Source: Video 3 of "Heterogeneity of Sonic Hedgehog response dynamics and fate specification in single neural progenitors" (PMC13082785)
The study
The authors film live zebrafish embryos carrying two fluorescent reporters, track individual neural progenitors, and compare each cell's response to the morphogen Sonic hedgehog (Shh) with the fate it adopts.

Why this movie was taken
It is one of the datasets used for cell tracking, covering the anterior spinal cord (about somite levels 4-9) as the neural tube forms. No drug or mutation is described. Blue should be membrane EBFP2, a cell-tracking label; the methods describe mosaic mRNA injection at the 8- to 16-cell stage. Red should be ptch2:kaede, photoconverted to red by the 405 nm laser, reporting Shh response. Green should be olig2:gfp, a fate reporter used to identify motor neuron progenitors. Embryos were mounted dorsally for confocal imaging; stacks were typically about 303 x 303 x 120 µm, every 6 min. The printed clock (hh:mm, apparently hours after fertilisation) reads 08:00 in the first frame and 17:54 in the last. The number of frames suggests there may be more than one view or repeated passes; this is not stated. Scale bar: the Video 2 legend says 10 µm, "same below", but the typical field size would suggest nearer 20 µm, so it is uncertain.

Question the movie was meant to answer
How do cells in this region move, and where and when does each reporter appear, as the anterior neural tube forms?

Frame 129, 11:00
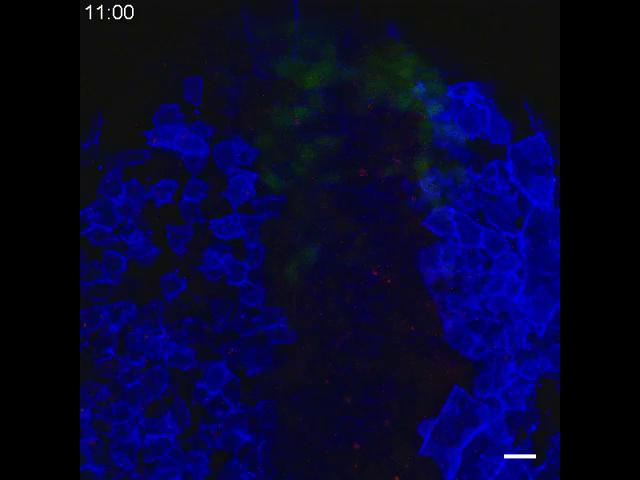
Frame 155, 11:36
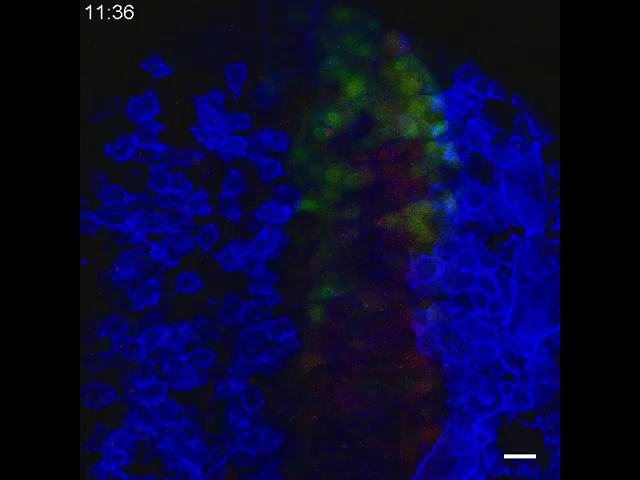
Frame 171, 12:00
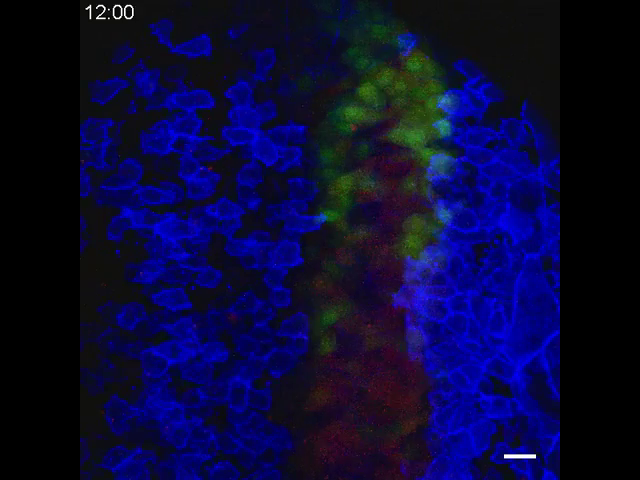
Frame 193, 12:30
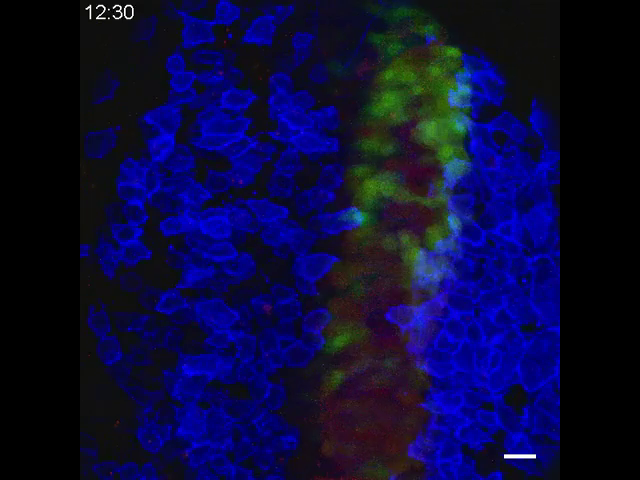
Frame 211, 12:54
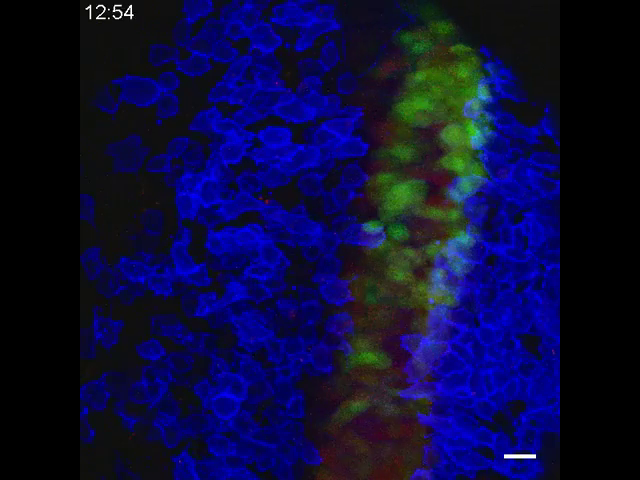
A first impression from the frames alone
The order and balance of the two reporters seem to reverse along the axis: olig2:gfp with little ptch2:kaede anteriorly, ptch2:kaede with little olig2:gfp posteriorly. Seen: at 11:00 the anterior groups carry clear olig2:gfp while photoconverted ptch2:kaede is only puncta. By 12:00-12:30 the posterior medial tissue is filled with diffuse ptch2:kaede but has only isolated olig2:gfp cells, and more olig2:gfp then builds among cells already carrying ptch2:kaede. Known: Kaede is stable, so brightness is accumulated response, and intermediate Shh response permits olig2. Inference: anterior progenitors may switch on olig2 after a shorter or smaller accumulated Shh response than posterior ones, so the threshold or speed of interpretation could be tuned to axial level and to how fast the tissue folds. Depth, photoconversion history, Kaede maturation and a contribution from adaxial mesoderm posteriorly could produce the same gradient.

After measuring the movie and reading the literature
Motor-neuron reporter spreads tailward; Shh reporter lights up together
In one forming zebrafish spinal cord the motor-neuron reporter came on first toward the head and later toward the tail, while the Sonic hedgehog reporter became visible at about the same time along the field; whether cells at different levels need different amounts of Shh was not tested.

The decisive test could not be run: depth-corrected Kaede in three-dimensional single cells at olig2 onset, by axial level. The nearest test available, red at green onset after controlling for onset time, was weak (partial rho 0.20-0.40). The proposal that the Shh threshold is tuned along the axis is therefore not established.

What is seen is narrower. olig2:gfp starts in two lateral wings and an anterior arch at about 10.5 h and spreads posteriorly. At 12:00 its brightness falls roughly five-fold from the brightest anterior to posterior rows, while photoconverted ptch2:kaede is flat. Red becomes visible at about 11.3-11.9 h at the levels sampled. There are not two opposing gradients; a wave crosses a nearly synchronous event.

In 21 de-duplicated green patches from this one embryo, green onset depends on position (rho 0.63) and red onset does not detectably (rho -0.13). Green came first in 11 of 13 anterior or middle patches, and red in 6 of 8 posterior ones. The trend in lag survives six threshold pairs, but the absolute order does not: anterior green-first drops to 6 of 12 when red is detected more sensitively relative to green. The most posterior row also reads green first.

Two features blur the pattern. Early green is lateral and early red medial, and a projection lays green cells over red floor plate, notochord or muscle. The paper's three-dimensional tracks help: in Fig. 2 anterior motor-neuron progenitors raise GFP while Kaede is near baseline, and posterior ones raise Kaede well before GFP. Video 4 agrees in the four rows that could be traced, but its green looks clipped.

An axial shift in reporter lag is therefore probably real. It does not follow that anterior cells need less Shh. The authors state that the two channels cannot be cross-correlated in time and that early responses fall below detection. A stable protein also accumulates for longer wherever olig2 is later. The simplest account is ordinary head-to-tail neural maturation acting on olig2; posterior FGF, known to alter Shh competence in chick, is an untested candidate.

The authors already report axial differences in how Shh response relates to fate and suggest differences in interpretation. What remains new is the within-embryo onset comparison, in about 20 patches of one embryo. Existing 3D tracks, split by position and corrected for maturation, followed by timed cyclopamine, would decide it.

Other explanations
(1) Detection and display, about 55% that it sets the absolute anterior sign (green before red). For: order flips with threshold; the authors say the two channels cannot be cross-correlated on one time axis and early responses are missed. Against as a full account: the axial trend in lag survives all 6 threshold pairs under one imaging setting. 
(2) Projection and tissue mixture, about 45% that it contributes materially. For: medial red, lateral green, separate left red strip. Against: Fig. 2 uses 3D segmentations. Not separable here. 
(3) Stack geometry or depth loss anteriorly, about 20%. Against: red at 12:00 is flat along the axis. 
(4) Axial tuning of the Shh amount or duration needed for olig2, about 12%. For: red at green onset rises posteriorly. Against: a stable accumulating protein gives this whenever olig2 is later; partial rho after controlling onset time is only 0.20-0.40. 
(5) Shh-independent early anterior olig2, about 5%, untested. 
Percentages are not exclusive.

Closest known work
Nearest: PMC13082785 (source, opened). Same movies; reports axial differences in how Shh response relates to fate. New here: only the within-embryo onset comparison by axial position (green onset varies, red onset not detectably). 
PMC4098999 (opened, passages): chick, posterior FGF alters progenitor competence to Shh; same idea that axial age changes Shh interpretation; different species, assay and cell types. 
PMC3369957 (opened, passages): zebrafish ptc2:Kaede; nkx2.2 needs higher and longer Shh than olig2; no axial onset comparison in passages read. 
PMC6733594 (opened, passages): ptc2:Kaede profiles largely similar along the axis of the converted region, at later stages. 
PMC2879390, PMC6240315: not opened (search abstracts only).

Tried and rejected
Several views or spliced passes: rejected. Opposite red gradient: not found at 12:00. First tracking run pooled overlapping seeds (46 entries); replaced by 24 de-duplicated tracks. Absolute order at lower red or green thresholds: not robust. Separating AP position from clock time: 1 of 4 onset windows significant, weak partial correlations. Video 4 strip tracing failed in 9 of 13 rows. Video 4 clipping: green spread statistic was not diagnostic; the claim rests on images and Fig. 2D. Strip thirds show posterior left-lateral tissue redder and less green than anterior at 12:00 but cannot separate neural from adaxial cells. Seven searches found no direct axial-onset measurement.

